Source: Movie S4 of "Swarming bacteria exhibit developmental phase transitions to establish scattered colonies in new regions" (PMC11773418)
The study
The authors grow Capnocytophaga ochracea, an anaerobic human oral bacterium that glides using the type 9 secretion system, on agar plates. They film its swarms under anaerobic conditions and measure their motion by image analysis and simulation.

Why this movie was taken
It overlays particle image velocimetry (PIV) on the swarm of Movie S1. Wild-type cells (ATCC 27872) were spotted (5 µl) on Trypticase Soy-yeast extract-hemin plates with 1% agar at 37°C and filmed by stereoscope every 5 min. Single panel: the raw images are greyscale, without a fluorescent marker; orange arrows are local velocity vectors, each an average over a small group of cells, computed on a regular grid and smoothed over 10 frames. No scale bar is seen in the frames supplied. The printed clock reads 24 hr at the start and 399 hr at the end, apparently adding 1 per frame; the supplement gives 24 to 55 h for Movie S1, which fits 376 frames at 5 min, so the printed hours after the first frame seem wrong.

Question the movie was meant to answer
Where, in which direction and how fast do groups of cells move on the plate over time?

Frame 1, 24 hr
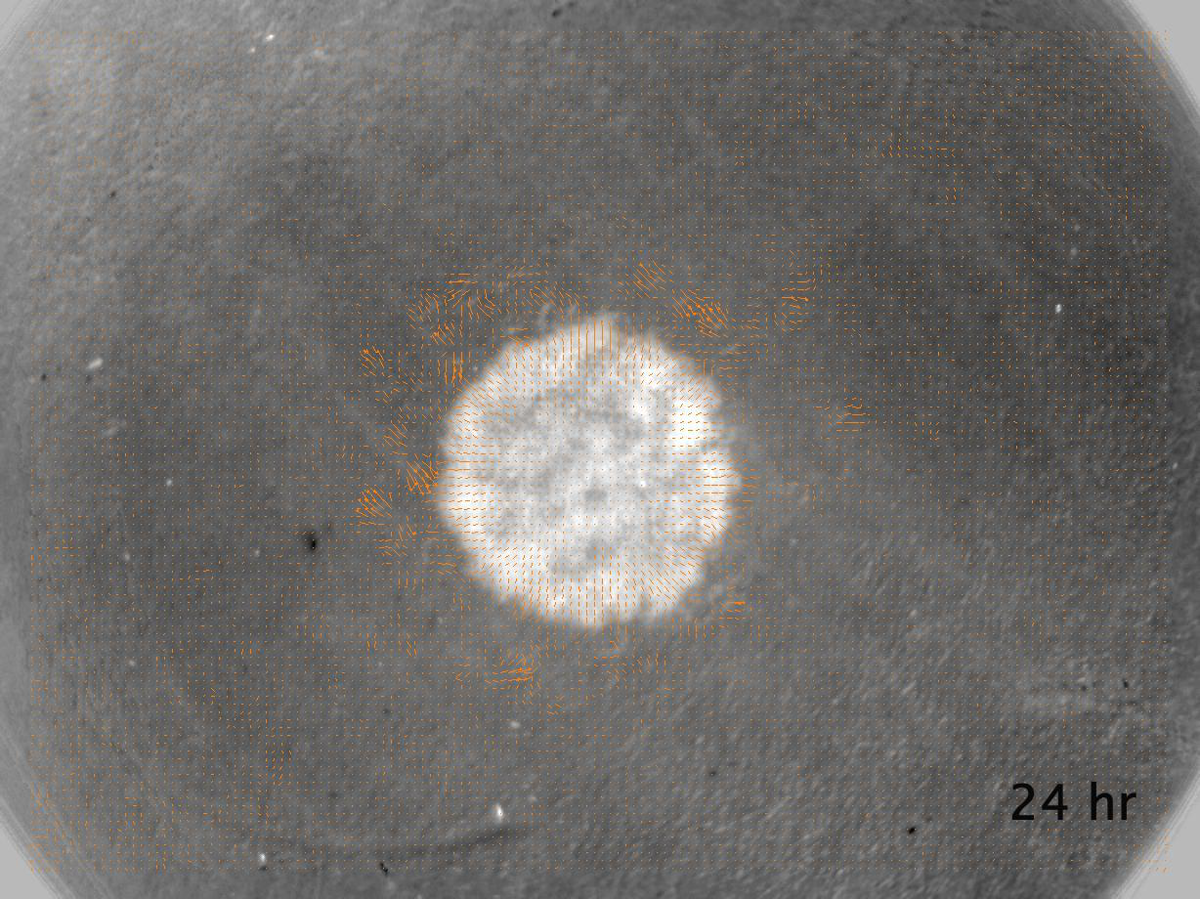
The system is a colony of *Capnocytophaga ochracea*, a rod-shaped anaerobe of the human mouth that crawls over surfaces without flagella. In related gliding Bacteroidota, a proton-driven motor of the type 9 secretion system (GldL and GldM) moves adhesins such as SprB along the cell surface; where these grip the substrate, the cell is pulled forward (PMC8986121). On moist agar, growth supplies new cells while gliding and contact between neighbours can turn individual movement into group flow. The velocity vectors probe that group flow, not single cells.

At 24 h the population is a compact, nearly round colony, dense enough to scatter light strongly, with a thick, slightly scalloped margin and a mottled, thinner-looking interior. Cell groups near the margin already move along radial lines, while vectors in the centre are short. This fits outward spreading by growth, gliding or both, though the arrowheads are too small here to confirm direction. Faint wisps touch the edge, and patches of longer, locally aligned vectors lie just beyond it around most of the margin, fewest on one flank. These are probably thin groups of gliding cells already outside the colony, although PIV can also produce spurious vectors on nearly featureless agar. A layer only a few cells thick would scatter too little light to be seen in one frame, so a wider, sparse swarm cannot be excluded.

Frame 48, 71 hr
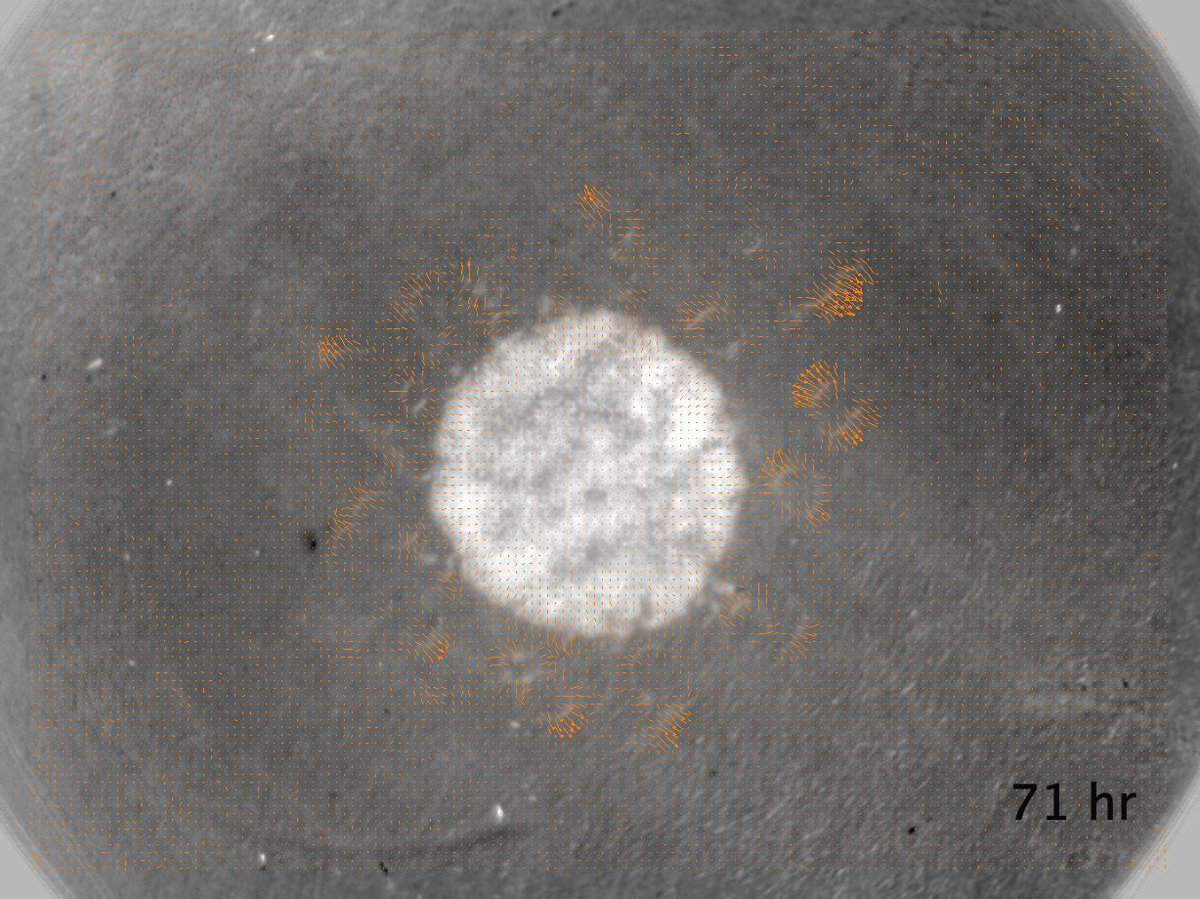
Small groups of cells outside the dense colony are opening into rings, while the colony itself widens by only about 6% over roughly 4 h (47 frames at 5 min; the printed 71 hr is unlikely). Radial vectors in its margin shorten, so expansion of the dense mass slows.

The vector patches, now on nearly all sides, match real structures, so most are not spurious. In several, vectors point away from a common centre, and a thin ring of cells forms there and grows; one clear example widens from about a tenth to nearly a fifth of the colony's diameter in 2.5 h, then starts to break open. Other patches are short lines moving broadside, the strongest of which lengthens away from the colony. A very faint layer also surrounds the colony, its edge advancing to about half a colony diameter beyond the margin; it may be sparse cells, the fluid they move in, or both.

Growth pressure should push a connected margin fairly evenly, so separate rings and lines ahead of it fit active gliding better. Aligned rods probably turn together in the moist film and circulate as the ring widens. The related *C. gingivalis* also swarms in circles that seed new circles at their edges (PMC10434198). Here the cells' paths along each ring are unresolved.

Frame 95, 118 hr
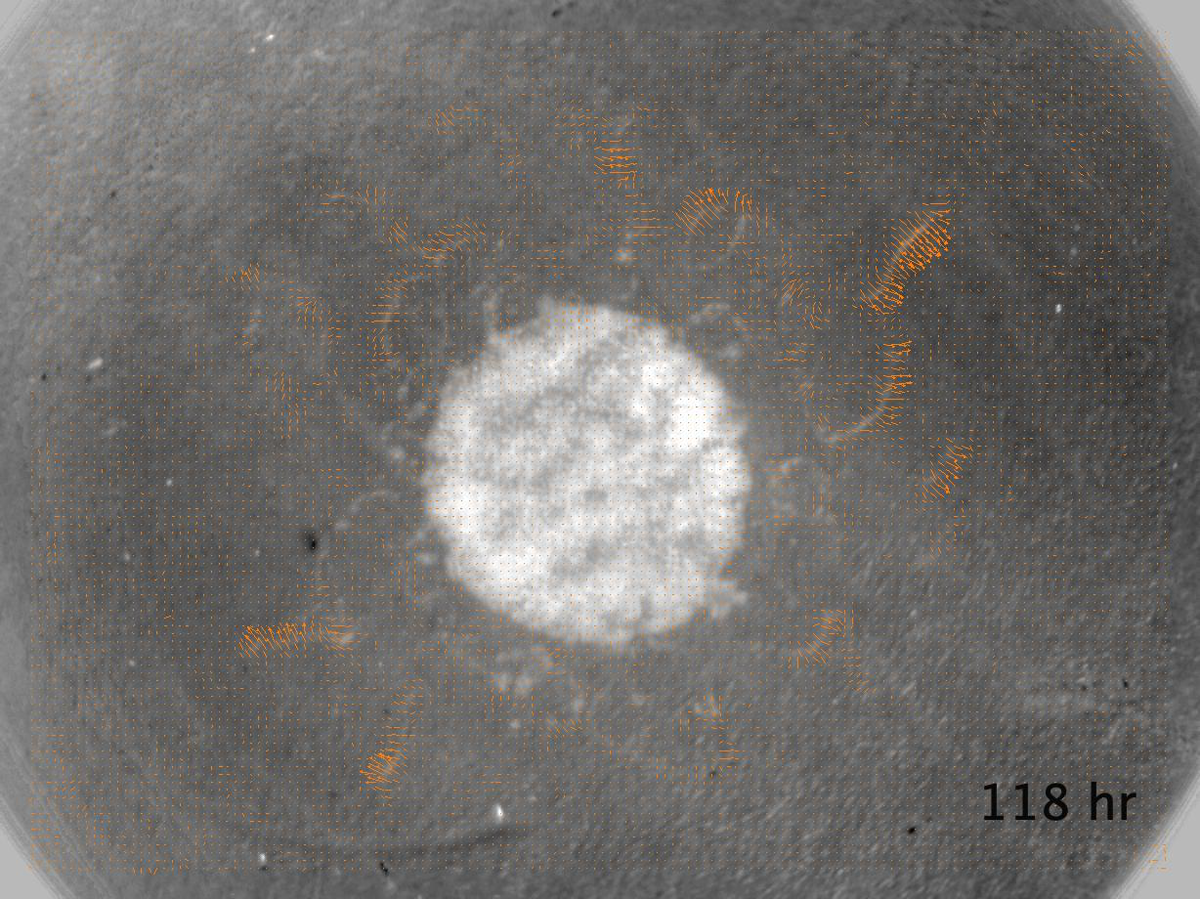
The ring-shaped and linear groups outside the colony are now becoming narrow, curved fronts that sweep across the agar. Most vectors lie across each arc rather than along it. The strongest front shifts by about a quarter of a colony diameter in roughly 4 h (47 frames), largely by growing at its outer end, while the dense colony widens by about 4% and its vectors stay short.

On the flank beside the strongest front, the ring that had been widening loses one side, and the remaining side becomes an arc: its inner end stays nearly fixed while its outer part advances, so it stretches and bends. Neighbour contact and a shared moist film probably hold the gliding rods together as a line. Rings nearer the colony widen a little more, then stop and persist as faint loops with short vectors. These groups may be stalled, or their cells may circulate along the rim, which PIV would hardly detect on a uniform line.

The faint layer around the colony keeps advancing, by about a seventh of a colony diameter, several times farther than the dense margin, and the outer ends of the longest fronts now reach its edge. New fronts appear as other patches fade, so activity is moving outward.

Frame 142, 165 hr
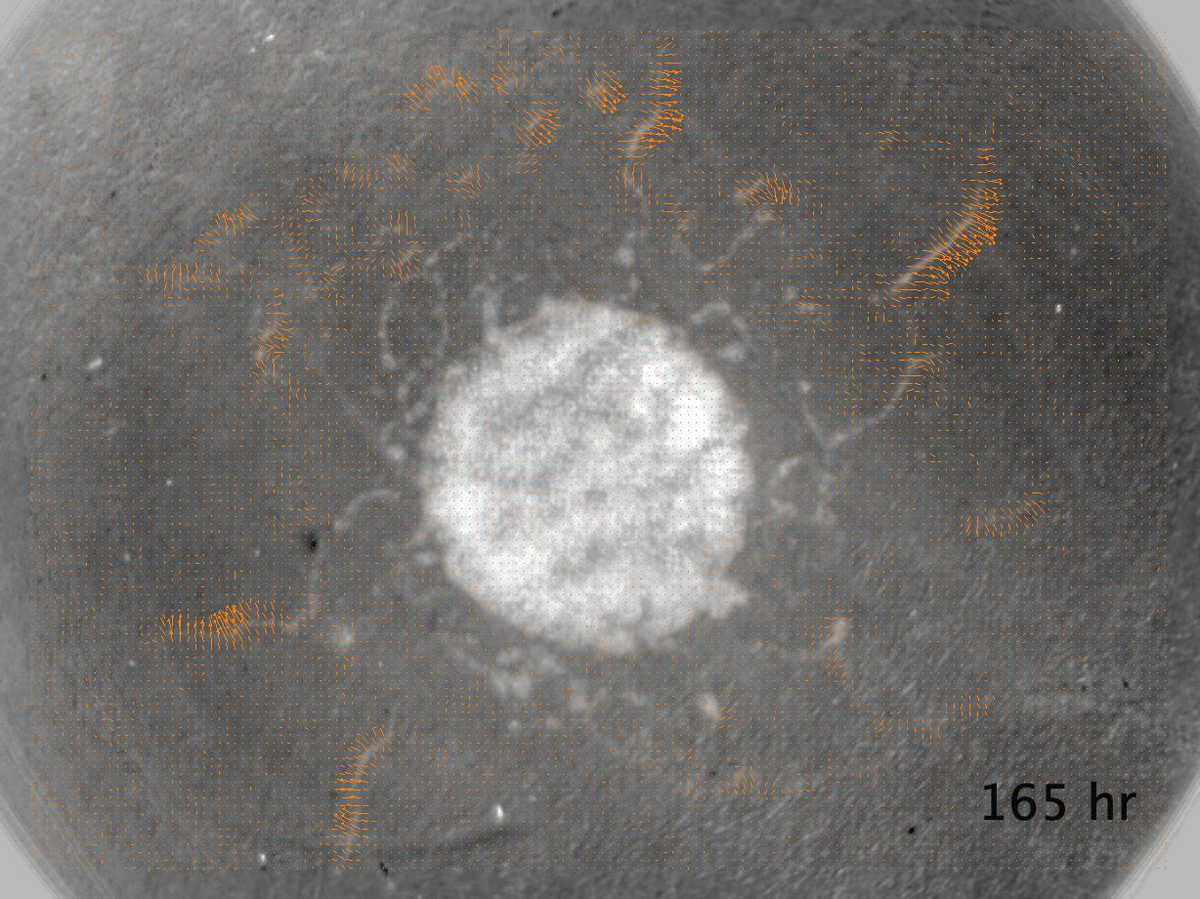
The strongest fronts now trail out from the colony like curved arms and sweep sideways around it as they extend. On at least three sides the sweep is clockwise as filmed, with an outward component too. The strongest front's line lies nearly along a radius, so its motion is mostly broadside; over about 4 h (47 frames) it lengthens at its outer end but shifts less than before. The faint layer's edge moves out by about an eighth of a colony diameter and bulges where arms reach it, so the arms probably help to extend the swarm.

A shared turning direction suggests a chiral bias in gliding rather than growth pressure. In *Flavobacterium johnsoniae*, SprB is usually described as following a left-handed helical track, though one group reported right-handed motion (PMC9870892); cells at its swarm edge turn left, and its vortices and those of *C. gingivalis* run counterclockwise (PMC9127263). A similar asymmetry here might bias how cells turn, with contact amplifying it, but a front's sweep need not match the path of its cells and the view may be mirrored.

The fast ends leave thin lines of cells behind. The neighbouring arc stays anchored at its inner end and its vectors weaken. Loops beside the colony sharpen yet barely move, so these cells may be growing in place or gliding along the line. The dense colony hardly widens.

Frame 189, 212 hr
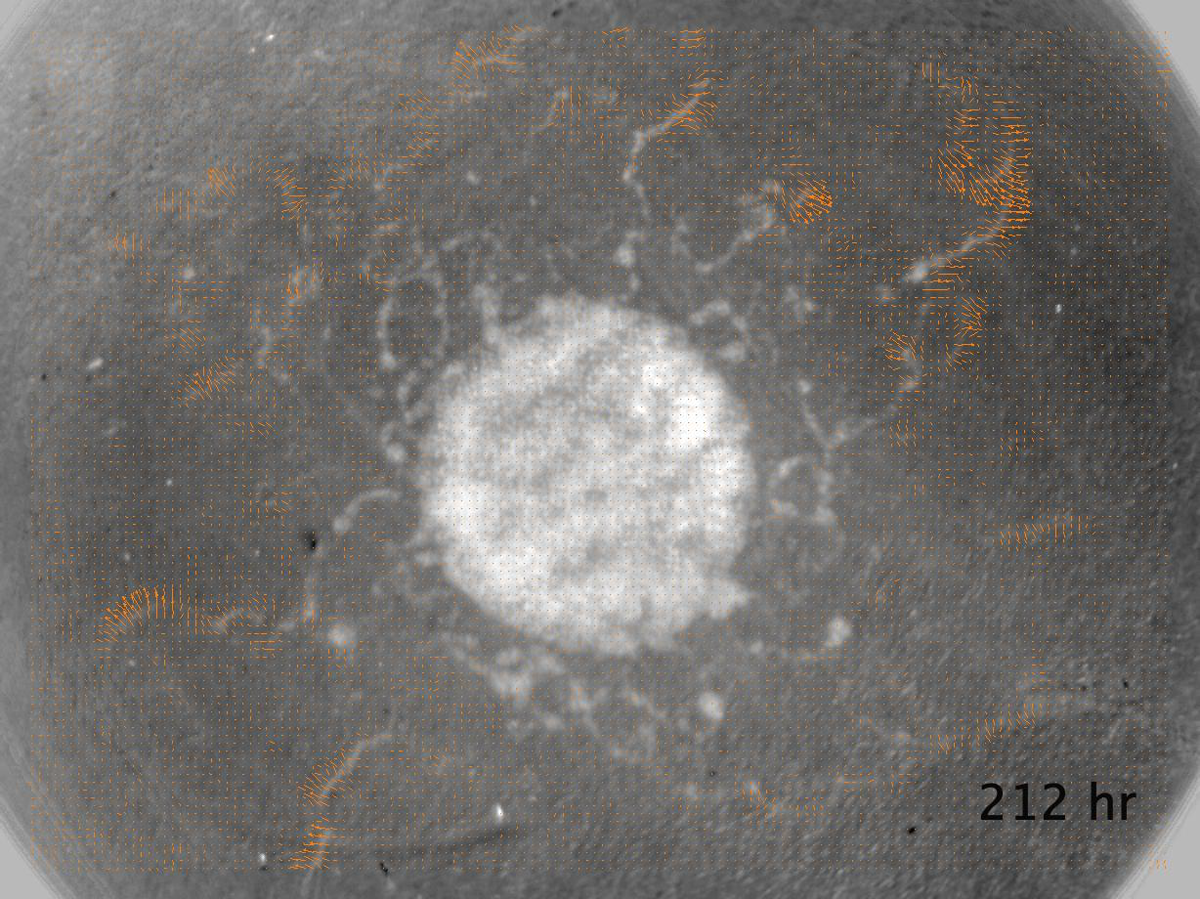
Movement is now concentrating at the outer ends of the arms, while the cell lines behind them stall and persist as a fixed lacework around a colony that hardly widens. Over about 4 h (47 frames), the strongest front's inner half stops and thickens into a bright knot as its outer half bends and pushes on by about a tenth of a colony diameter. On the opposite flank, the arm's active stretch shifts outward and curls. Cells in the stalled lines are probably crowded or short of moist film or nutrients; the knots could form by pile-up, growth in place or local circulation.

New groups also appear. A patch with strong vectors arises just behind the strongest front and seems to join it in a hook. The neighbouring arc, whose motion I called weakening, sends two groups away from its tip in roughly opposite directions. This qualifies the shared clockwise sweep: most large arms still follow it, but a chiral bias does not dictate every group's heading, and local contacts or reversals may redirect cells.

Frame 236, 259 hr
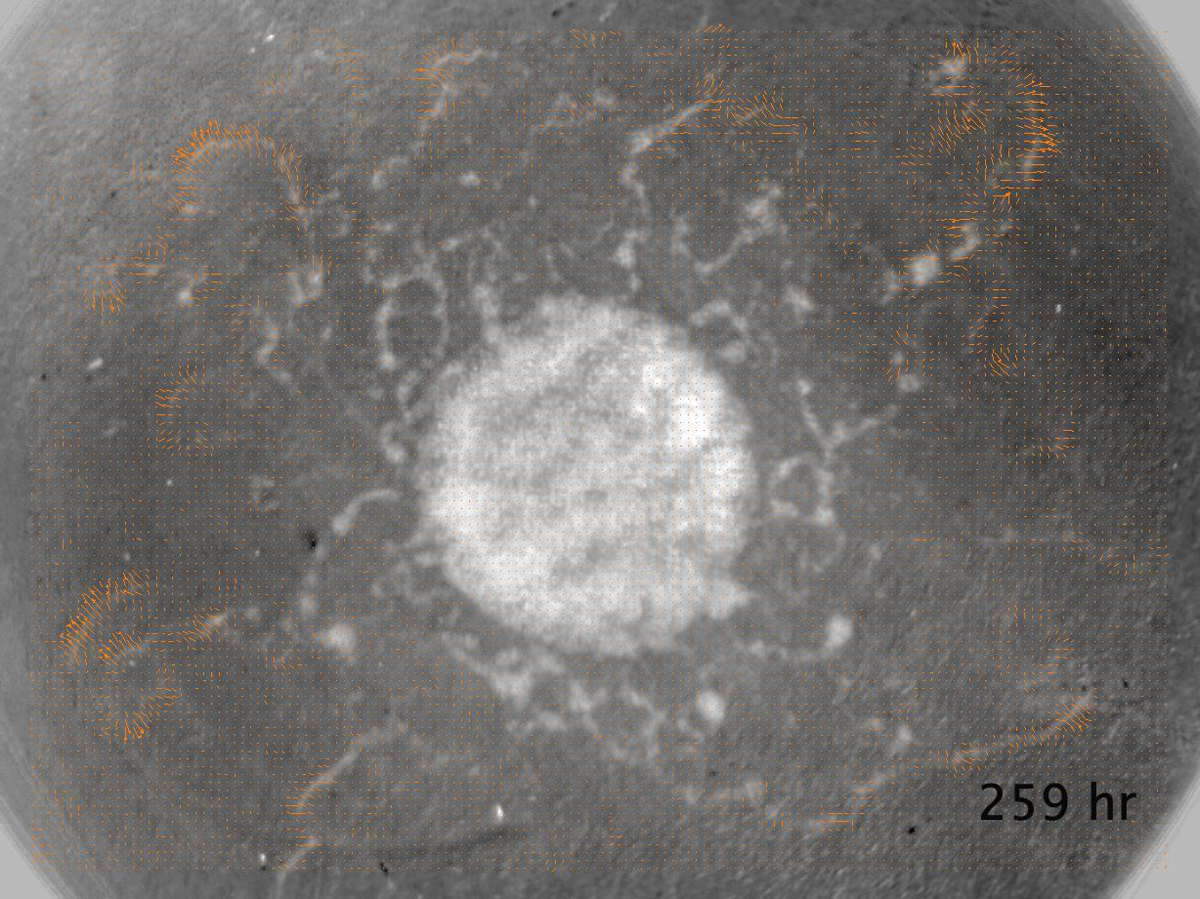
Cells are now accumulating at intervals along the arms, while active movement survives mainly in curved fronts at the periphery. The strongest arm splits into beads over about 4 h (47 frames): its knot thickens, a second knot condenses just beyond it, and a dimmer gap opens before the outer tip, which creeps outward by under a tenth of a colony diameter. Another bright cluster, at first a small ring, condenses behind this tip, where the hook's vectors had been strong. Because knots arise where groups have just been moving, pile-up or tight local circulation seems likelier than growth alone, although the cells' paths are unresolved.

Elsewhere, scattered patches become one coherent arc that bulges outward while its inner end stays put, probably as contact aligns neighbouring rods. The arm that had begun to curl bends further back around its tip, with separate moving groups behind its leading edge. Other patches weaken, and one arm below the colony slows.

The dense colony no longer widens, so spreading depends on the distant groups. The lacework keeps its shape, but the field around the colony brightens and more small points appear between its lines. Vectors there are near zero, so cells left behind are probably multiplying in place, although PIV would miss movement within a uniform layer.

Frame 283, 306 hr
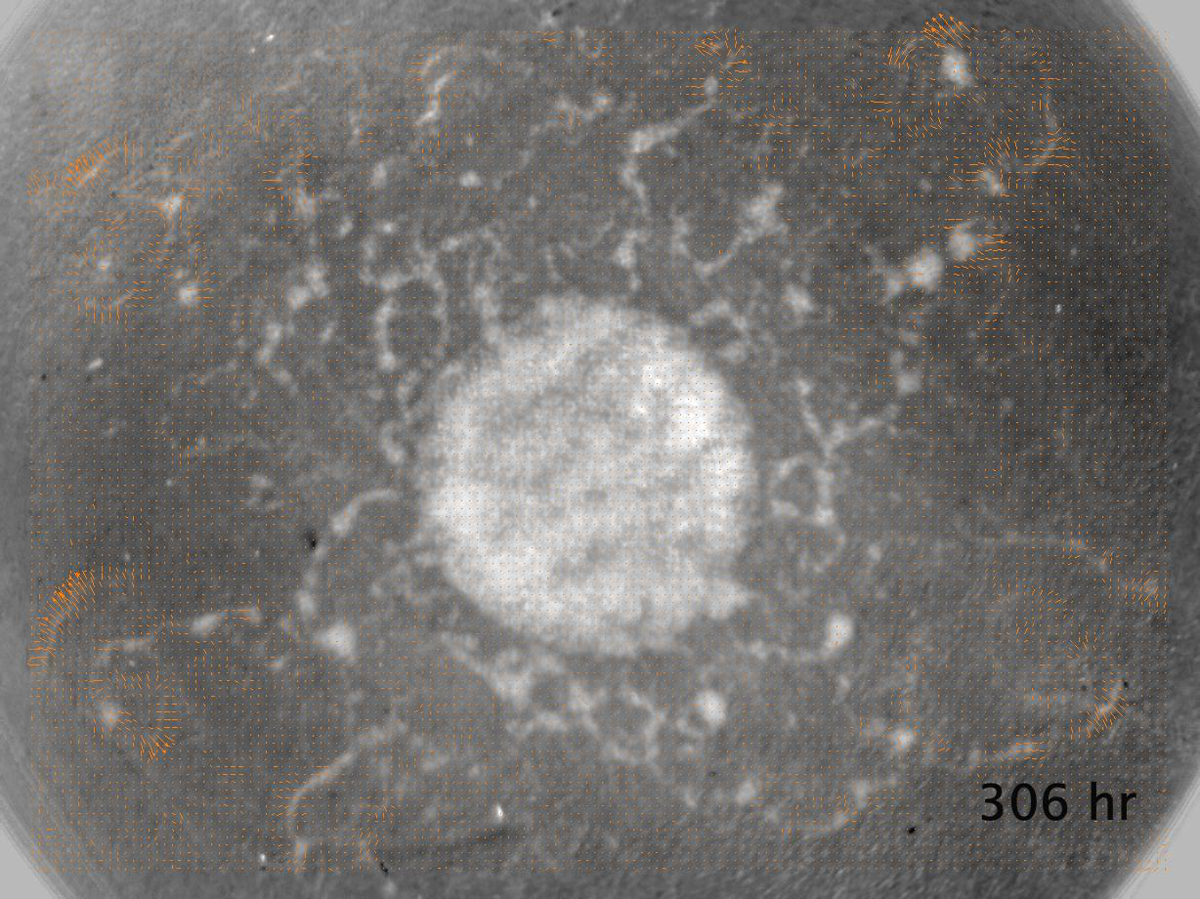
The gliding groups are breaking their own fronts into compact clusters while smaller parties carry on outward. On the strongest arm, the second knot rounds up and a third condenses beyond it over about 4 h (47 frames), extending the bead chain toward a tip that now creeps and has weaker vectors. The second knot keeps strong vectors at its outer side but hardly moves, so cells may be joining, leaving or circulating there; this supports local capture over growth alone, though flow direction is unresolved.

The arc that had become coherent does not last. It stays nearly in place, thins and starts to break, and its inner limb meets neighbouring lines at a junction that thickens into a bright knot. The strongest motion on this flank passes to another front, which sharpens out of the faint loops next to it and advances by roughly a tenth of a colony diameter.

Beside this front, a small ring with a bead on its rim widens to well over its earlier diameter. In the curled arm, too, a ring opens inside the bend: one part of its rim condenses into a knot as another part moves away, and the outer front advances by about a tenth. Curving paths and crossings probably bring cells together, and crowding then traps some. The dense colony is fixed, and the field around it goes on brightening.

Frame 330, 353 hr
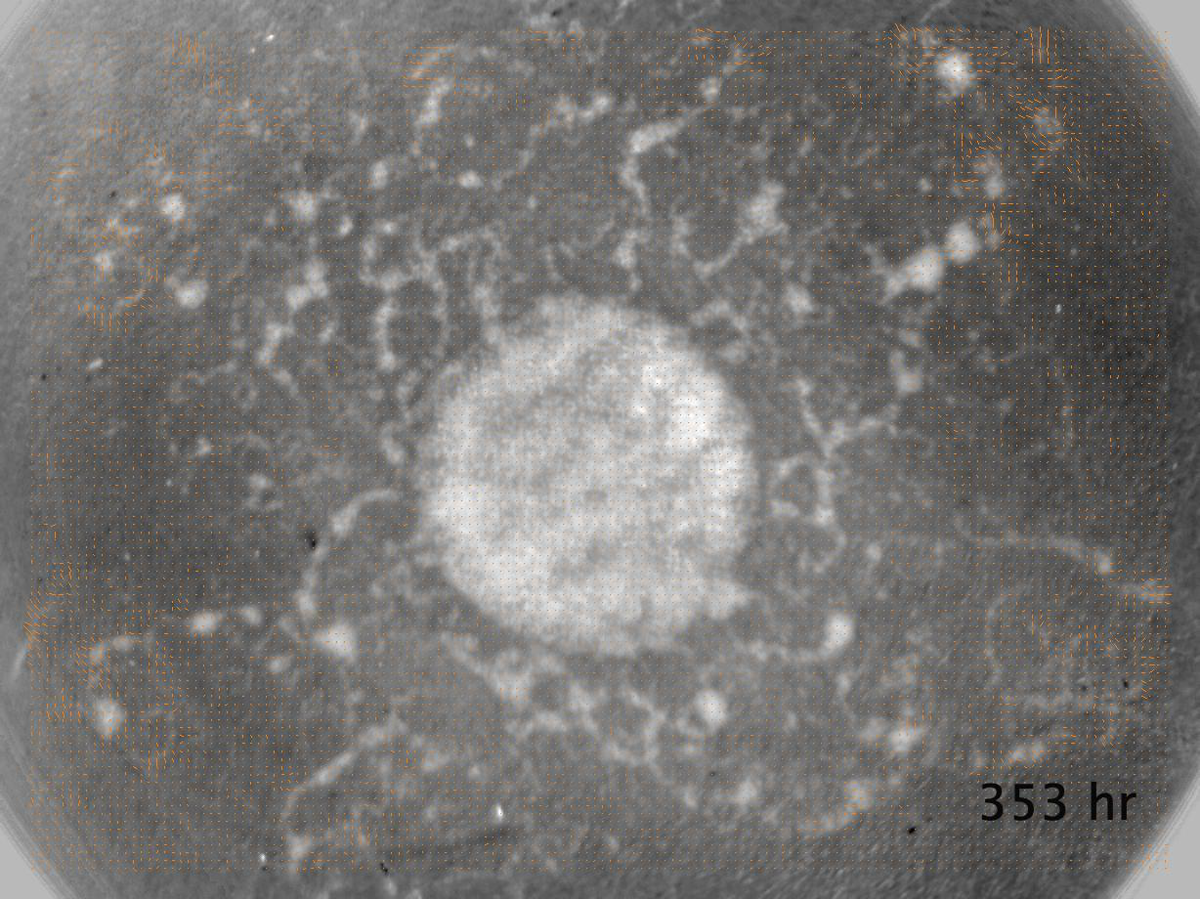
Most gliding groups are now slowing and settling into clusters, leaving less collective motion across the surveyed agar. Over about 4 h (47 frames), vectors shorten on nearly every flank. At the strongest arm's outer end, the moving line shortens and condenses into a new compact cluster, extending the bead chain. The group condensed behind it rounds up as its vectors fade.

Part of the apparent quieting is loss from view: the curled arm's outer front crosses the edge of the PIV grid and remains faintly visible beyond it. Behind that front, the far side of the inner ring stalls and fades while the knot on its rim brightens, supporting local capture.

On the flank above this arm, the ring with a bead on its rim still widens slightly. Its vectors point across the rim, away from the centre, so the group is spreading rather than simply turning around the bead, although cells could also glide along the rim unseen.

Crowding, drying film or falling nutrients could each be slowing the cells; these images cannot separate them. The dense colony does not widen and the lines hold their places, so clusters probably form from cells already outside. The field between the lines brightens as motion fades, most strongly now at middle distances from the colony, which suggests that growth of those cells adds to the clusters.

